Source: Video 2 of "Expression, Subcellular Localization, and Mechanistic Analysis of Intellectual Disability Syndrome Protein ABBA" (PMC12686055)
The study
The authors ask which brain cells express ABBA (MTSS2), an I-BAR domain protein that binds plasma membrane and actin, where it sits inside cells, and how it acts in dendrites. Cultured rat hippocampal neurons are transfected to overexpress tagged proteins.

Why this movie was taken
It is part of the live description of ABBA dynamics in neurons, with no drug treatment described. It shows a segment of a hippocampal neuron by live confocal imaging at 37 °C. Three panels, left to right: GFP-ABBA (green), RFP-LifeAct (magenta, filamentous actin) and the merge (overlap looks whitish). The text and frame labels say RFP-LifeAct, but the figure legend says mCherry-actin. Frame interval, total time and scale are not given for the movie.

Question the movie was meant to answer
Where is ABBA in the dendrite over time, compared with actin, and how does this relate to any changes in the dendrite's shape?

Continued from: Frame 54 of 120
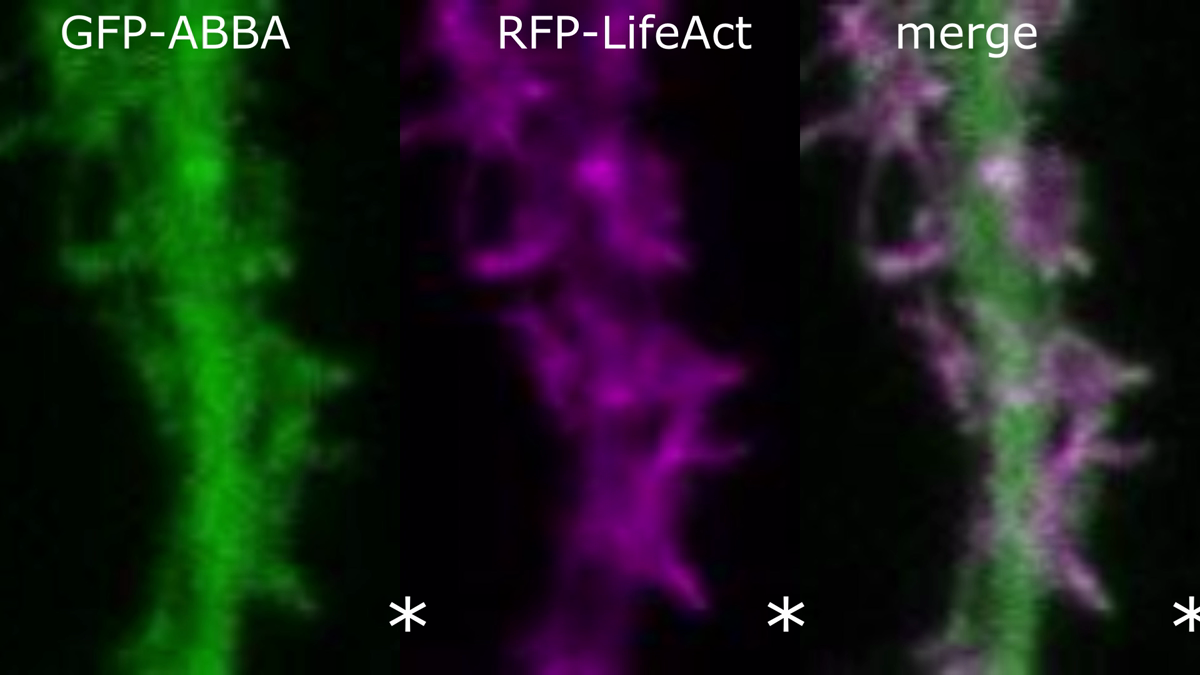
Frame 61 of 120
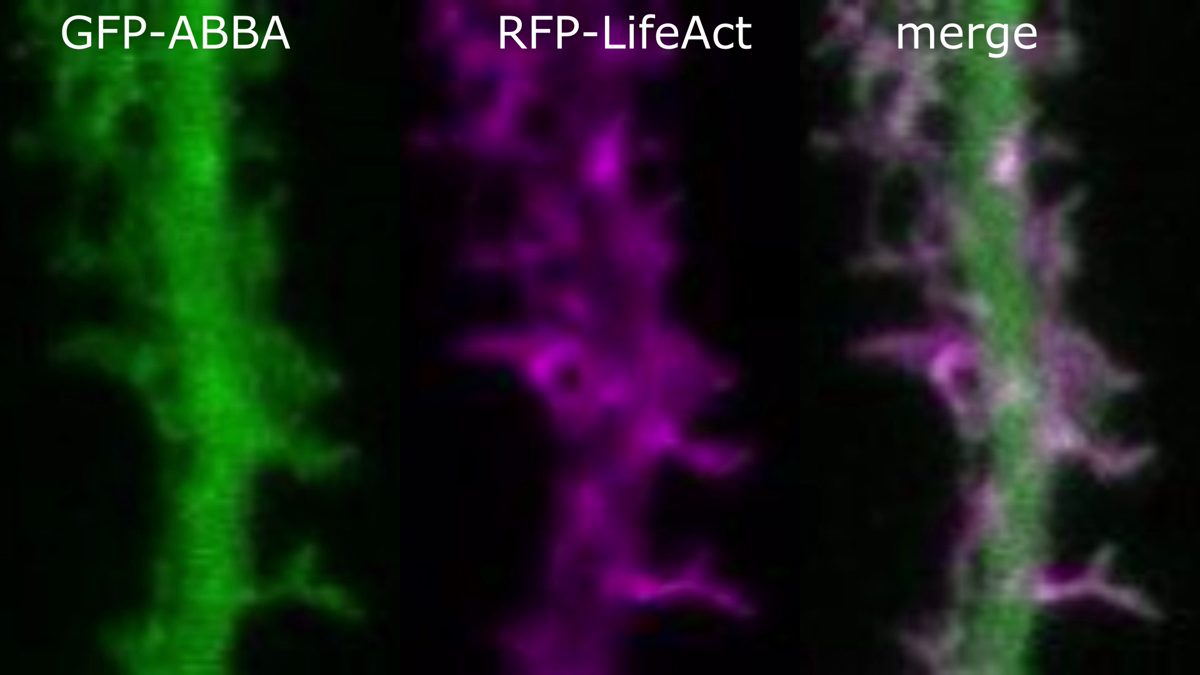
The dendrite resolves the lower rib into a filopodium that then branches, while the actin band linking the ribs disappears. In the first step the lower spike becomes a long, straight process, and the triangular protrusion and upper rib become a closed loop with a LifeAct-dense lower rim. In the next, the loop opens into a frayed fold and a bent finger, and the straight process carries a side branch. Probably actin in the band disassembled or was reused while filaments along the spike supported the filopodium; the branch could be new assembly on its flank or a splitting strand.

GFP-ABBA lines the loop and filopodium, then enters both branches. In the side branch it is strong relative to LifeAct, which dominates the base, again favouring ABBA on thin, outward-bent membrane. Opposite, a new pointed arm rises from a LifeAct-rich ring, with ABBA less prominent at its base. Higher up, LifeAct fades again from the hanging process and dims in the foot it meets, yet faint ABBA still outlines the process and the gap remains enclosed. The asterisk vanishes while the dendrite image is unchanged, so it probably marked the site of this filopodium.

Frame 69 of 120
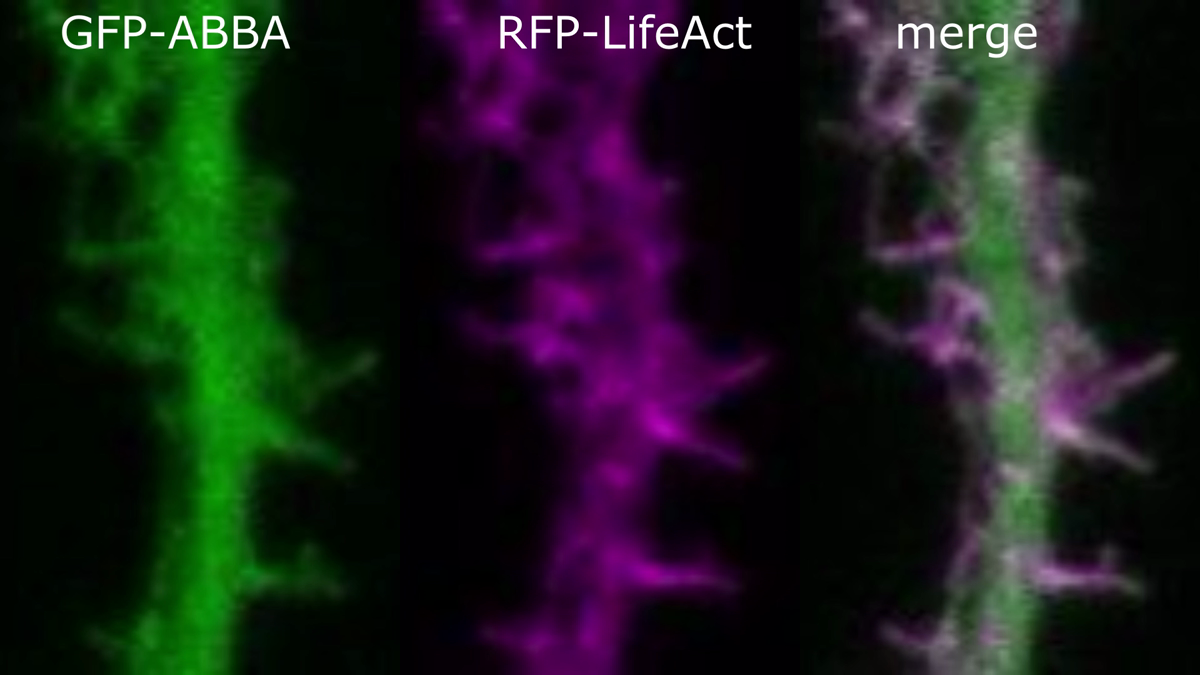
The dendrite consolidates its ragged edge into straight spikes. In one jump, the frayed fold narrows to a finger angled outward and the bent finger below straightens into a tapering spike, both arising from a shared LifeAct-dense base. Probably filaments align from this base into the spikes while the network in the fold thins; LifeAct cannot show whether they form tight bundles. Opposite, the ringed, pointed arm gives way to a thinner, crooked process. Above it, a LifeAct-rich filopodium still meets the hanging process, where a little LifeAct has returned, so this enclosed gap recurs in successive samples even as its actin fluctuates.

GFP-ABBA reaches along both new spikes, but LifeAct is stronger at their base. On the branched filopodium, the side branch has shortened and lost most of its LifeAct, yet a small ABBA-positive stub remains. This suggests that ABBA can stay on a protrusion as its actin disassembles, although movement between channel acquisitions or a focus change could also separate the signals. The bright actin spot over the upper shaft also fades.

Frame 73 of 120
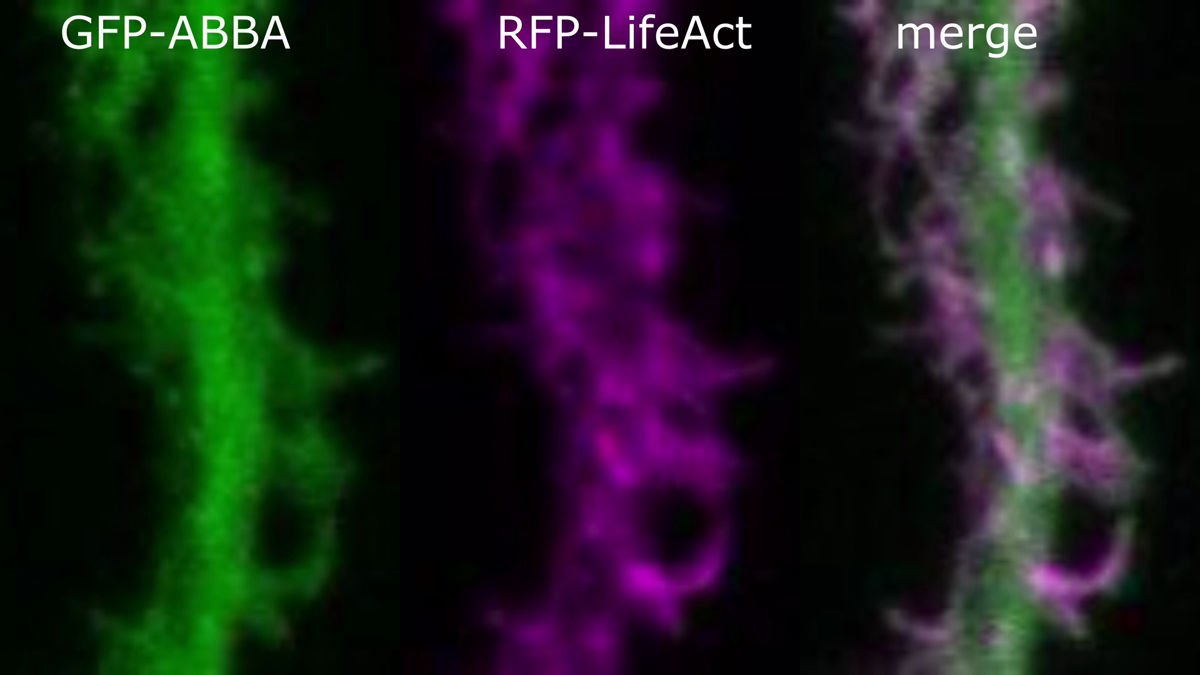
The dendrite turns its spiky edge back into a broad fold and curves the lower filopodium toward it, almost enclosing a gap. The tapering spike above has become a wide, LifeAct-rich lobe, while the outward-angled finger persists on a broader base. Probably branched actin spreads membrane from the spikes' shared base. The filopodium could bend through asymmetric assembly, pulling at its root or adhesion to the lobe, but one jump cannot distinguish these.

LifeAct is densest at the curved process's root, where a small spike now projects, and thins toward its tip; GFP-ABBA follows the curve into that distal part and more diffusely fills the lobe. ABBA therefore tracks the bent membrane without mirroring actin density, although its soluble pool may contribute. The ABBA-positive stub is no longer distinct, so it was not a lasting marker.

Opposite, the crooked process and the filopodium that met the hanging process give way to an actin-rich mesh along the margin, while the hanging process itself regains clear LifeAct, again showing local remodelling.

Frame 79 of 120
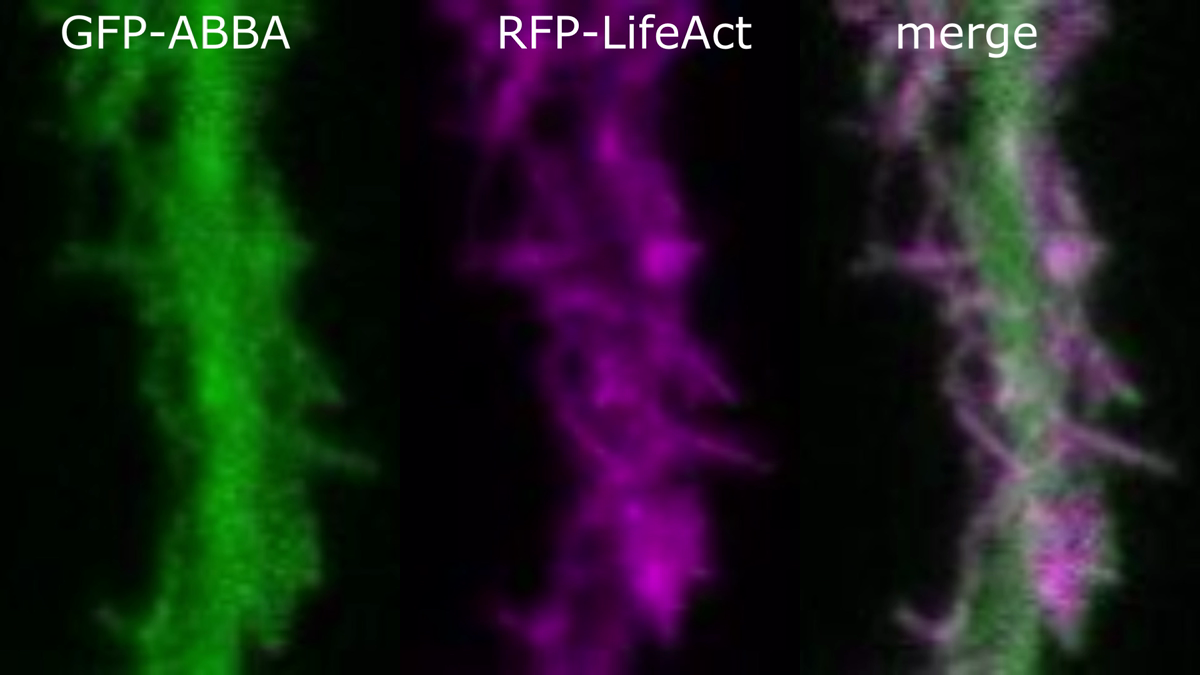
The dendrite swaps the two states between neighbouring sites: the curved filopodium and its gap become a compact, LifeAct-rich lobe, while the broad fold above has become a straight filopodium. Branched actin probably fills the lobe as the fold's filaments are gathered together or lost. Membrane could have spread across the gap, or the curved process could have collapsed onto the shaft; one jump cannot separate these. The outward-angled finger above is now a short, tapering point.

GFP-ABBA extends evenly to the lobe's ragged outer edge, where LifeAct is weaker than in the interior, and runs the length of the new filopodium. Opposite, the actin mesh thins and a straight filopodium projects from a LifeAct-rich foot; ABBA is relatively stronger toward its tip. Both sites repeat the pattern of ABBA reaching outer, bent membrane with actin densest behind it, though movement between channels could still contribute. Higher on the shaft margin, a new compact LifeAct focus appears with only a weak ABBA peak, so dense actin alone does not predict strong ABBA enrichment.

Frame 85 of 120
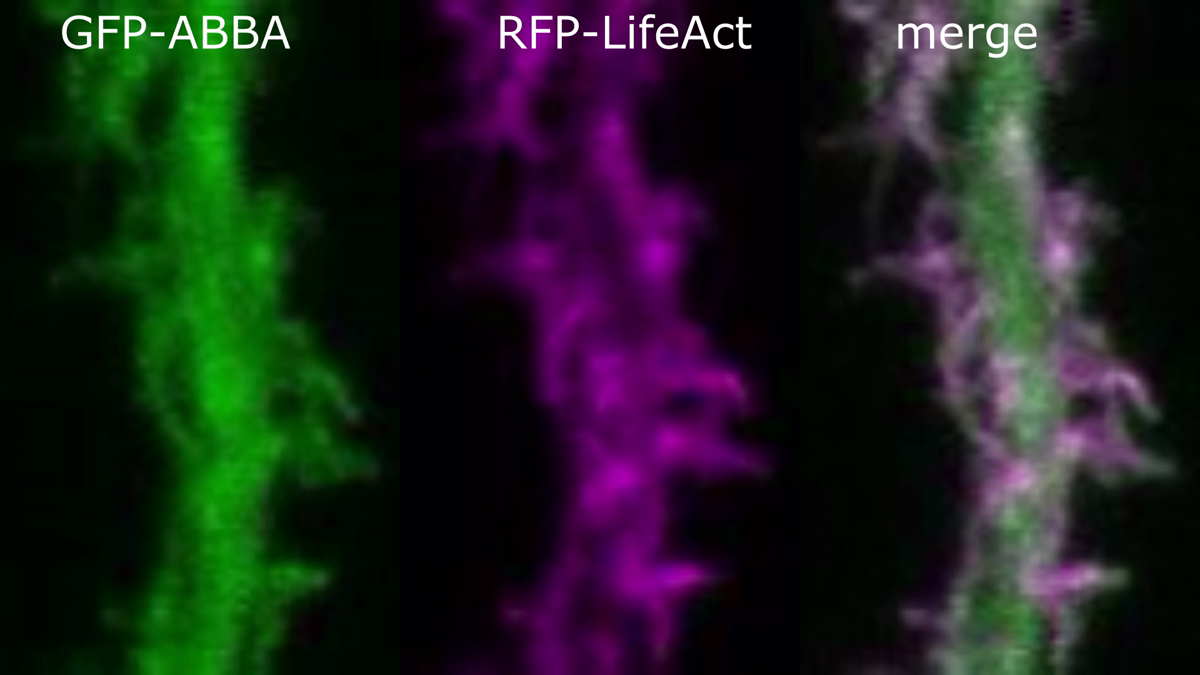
The dendrite collapses its large actin lobe and rebuilds outgrowth just above it. The lobe's LifeAct-filled membrane is gone, leaving a short finger with a dense actin base, while the straight filopodium has broadened into a triangular foot and the tapering point above has become a hooked arm. A thin membrane bridge joins these two around a gap. Branched actin was probably dismantled in the lobe and assembled at the neighbouring bases, but one jump cannot show that subunits moved between them.

GFP-ABBA and LifeAct both fill the hook, and the spike keeps a nearly constant balance of the two along its length. Only toward the tip of the new finger does ABBA clearly hold up where LifeAct fades, so ABBA does not lead actin in every protrusion. Higher up, the compact LifeAct focus, which had only a weak ABBA peak, now has a brighter one as its actin dims. This is a first hint that ABBA can accumulate after actin; a focus change could also explain it.

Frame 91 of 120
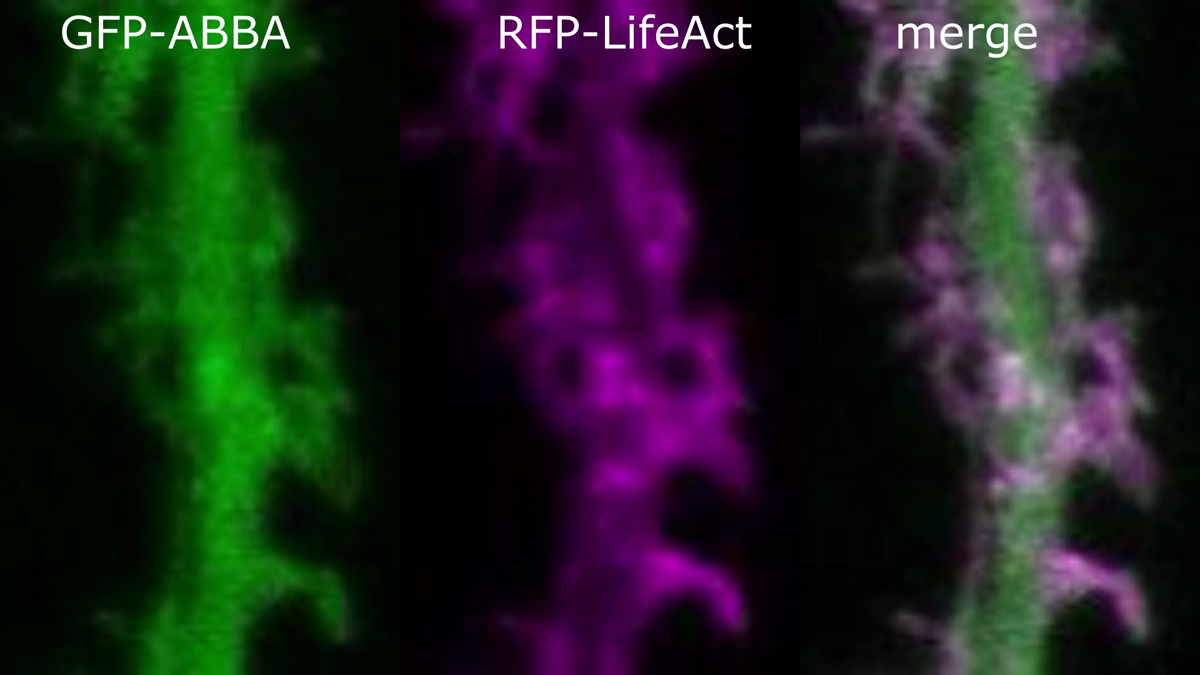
The dendrite closes its neighbouring protrusions into a broad, ring-like fold while the short finger below lengthens and curves away from it. The hooked arm and spike merge around their gap, and LifeAct now forms a thick, continuous rim. Branched actin probably spread membrane between them, although two processes folding together could look similar. LifeAct fills the finger from its widened base along the arc, suggesting active assembly, but one jump cannot separate bending from growth.

GFP-ABBA reaches the finger's distal end and faintly marks the fold's outer corners, but fills the fold diffusely, so it follows the new membrane without matching the actin-rich rim. Opposite, the straight filopodium loses most of its LifeAct while a thin ABBA-positive process remains, another hint that ABBA can outlast prominent actin; a focus change could contribute. Below it, LifeAct encloses a second gap. Higher up, the ABBA hotspot fades as the actin focus spreads into a margin band, so that enrichment was transient.

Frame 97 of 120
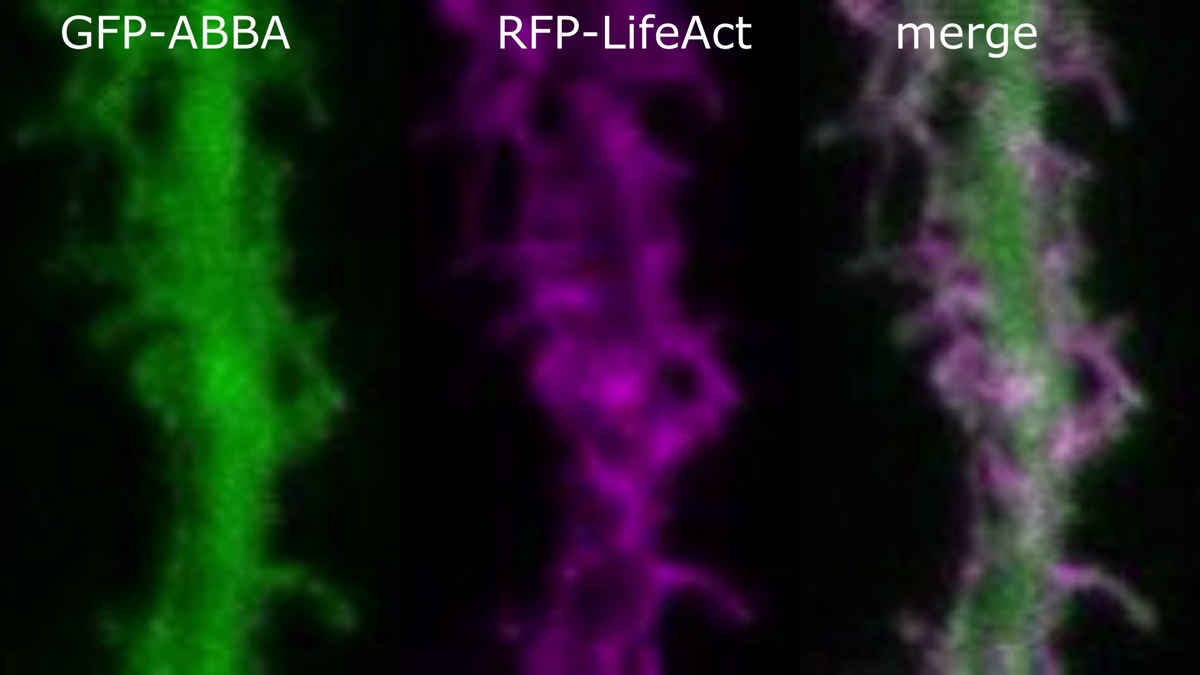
The dendrite trims its broad ring-like fold to a narrow, angular loop and thins the finger below. The fold's lower corner withdraws, but the LifeAct-rich rim still encloses the gap, so the cortical actin framing it probably outlasts the looser network beside it. The finger loses its wide, actin-dense base and partly straightens. This suggests that the earlier base was a temporary branched network, leaving a slimmer core.

GFP-ABBA marks the loop's outward-pointing apex and is relatively strong at the finger's tip, where LifeAct is weaker, repeating the pattern of ABBA on outer, bent membrane.

Opposite, LifeAct fills the second gap to form a compact lobe, with ABBA at its outer edge. The thin ABBA-positive process above regains LifeAct along its base, so ABBA may have held a protrusion that actin later re-entered. However, fine processes look sharper across the segment, and a focus change could explain this return and the filopodium now visible near the top.

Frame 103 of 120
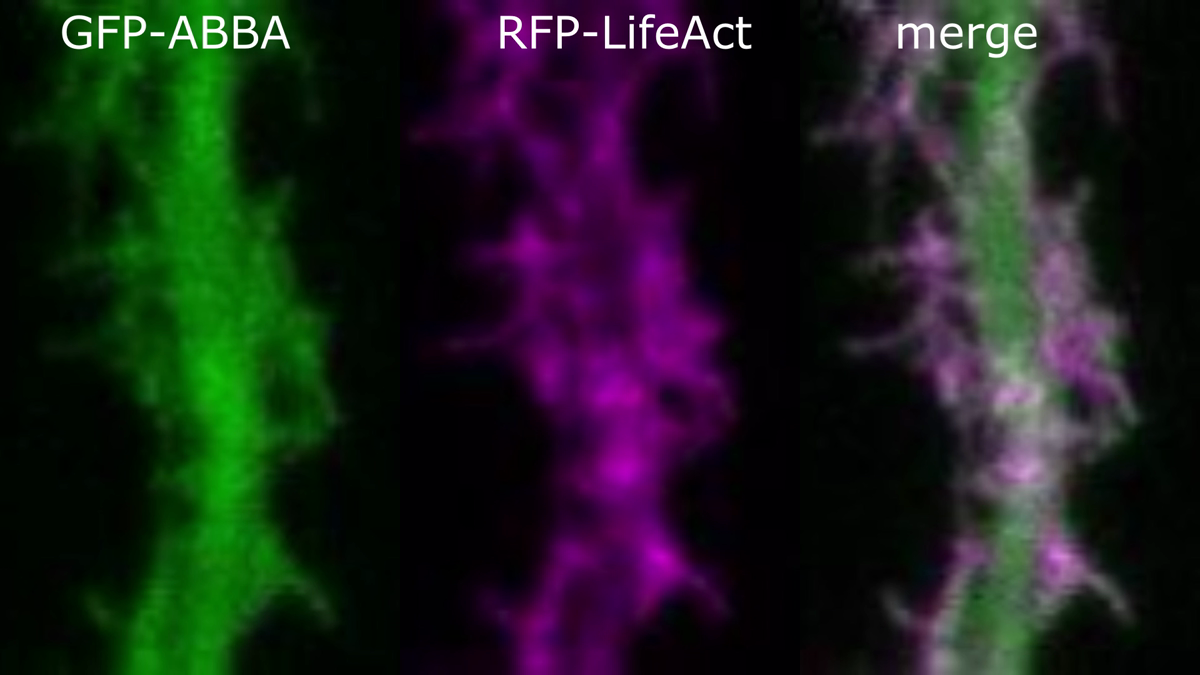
The dendrite shifts actin up its margin from the angular loop and rebuilds the broad foot of the finger below. The loop's thick lower rim loses most of its LifeAct while a dense, ragged patch fills the margin just above. Branched actin was probably dismantled in one place and assembled in the other, though one jump cannot show subunit transfer. The finger shortens onto a triangular, LifeAct-rich base, so the base lost earlier was a recurring state rather than a one-off stage toward a slim finger.

GFP-ABBA still traces the loop's outer edge to its pointed tip, where LifeAct is now faint, and extends along the finger beyond its dense foot. This supports ABBA outlasting prominent actin on outward-bent membrane, although movement between channels could contribute.

Opposite, the compact lobe thins as a long, straight filopodium appears beside it, carrying LifeAct but only faint ABBA. Strong ABBA enrichment is therefore not evident in every filopodium.

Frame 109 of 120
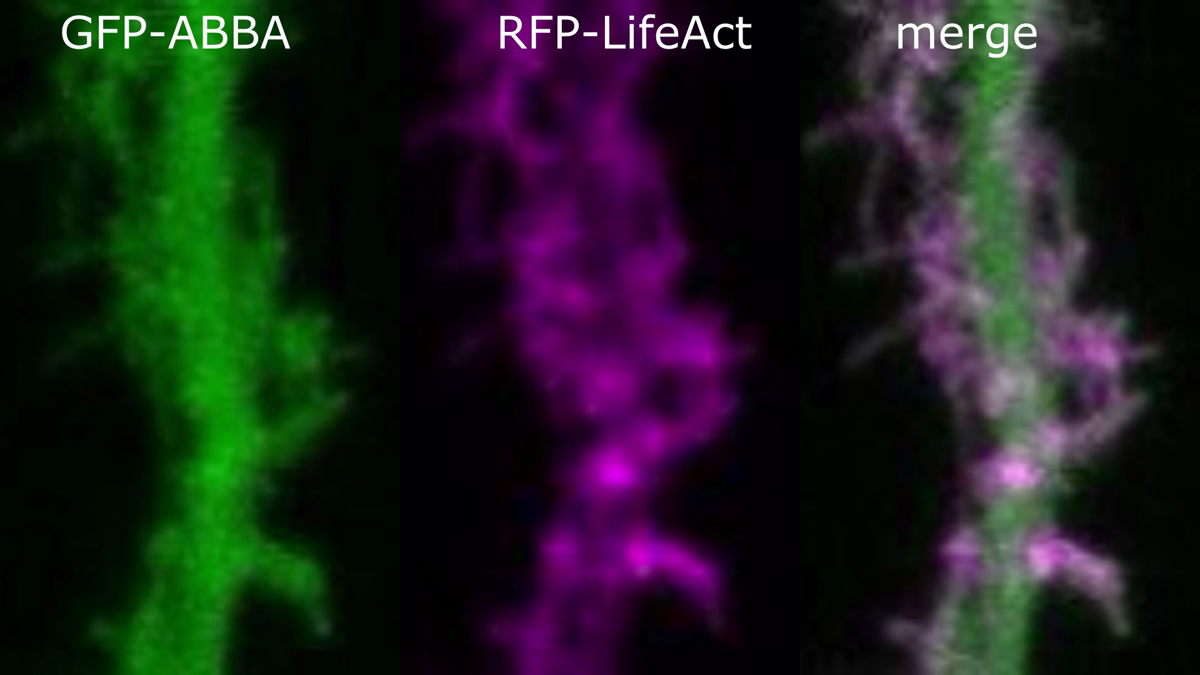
The dendrite returns actin to the loop's lower rim and turns the finger below into a thick, hooked arm. LifeAct now runs from the shaft along that rim toward a straight, outward tip, while the ragged patch above condenses at the loop's outer corner, where a small spike projects. Probably branched actin broadens the arm and corner while narrower strands support the rim and spike. One jump cannot show whether actin flowed between these sites or the loop simply folded.

GFP-ABBA follows the rebuilt rim to its tip, fills the arm and reaches the fine point where LifeAct fades. Because ABBA marked the loop's edge when actin there was faint, it may have stayed on membrane that actin later re-entered, though the rim has also changed shape.

Opposite, the straight filopodium loses much of its LifeAct but keeps faint ABBA, so their balance changes within one protrusion. A LifeAct spot over the shaft brightens and tightens, possibly partly through focus.

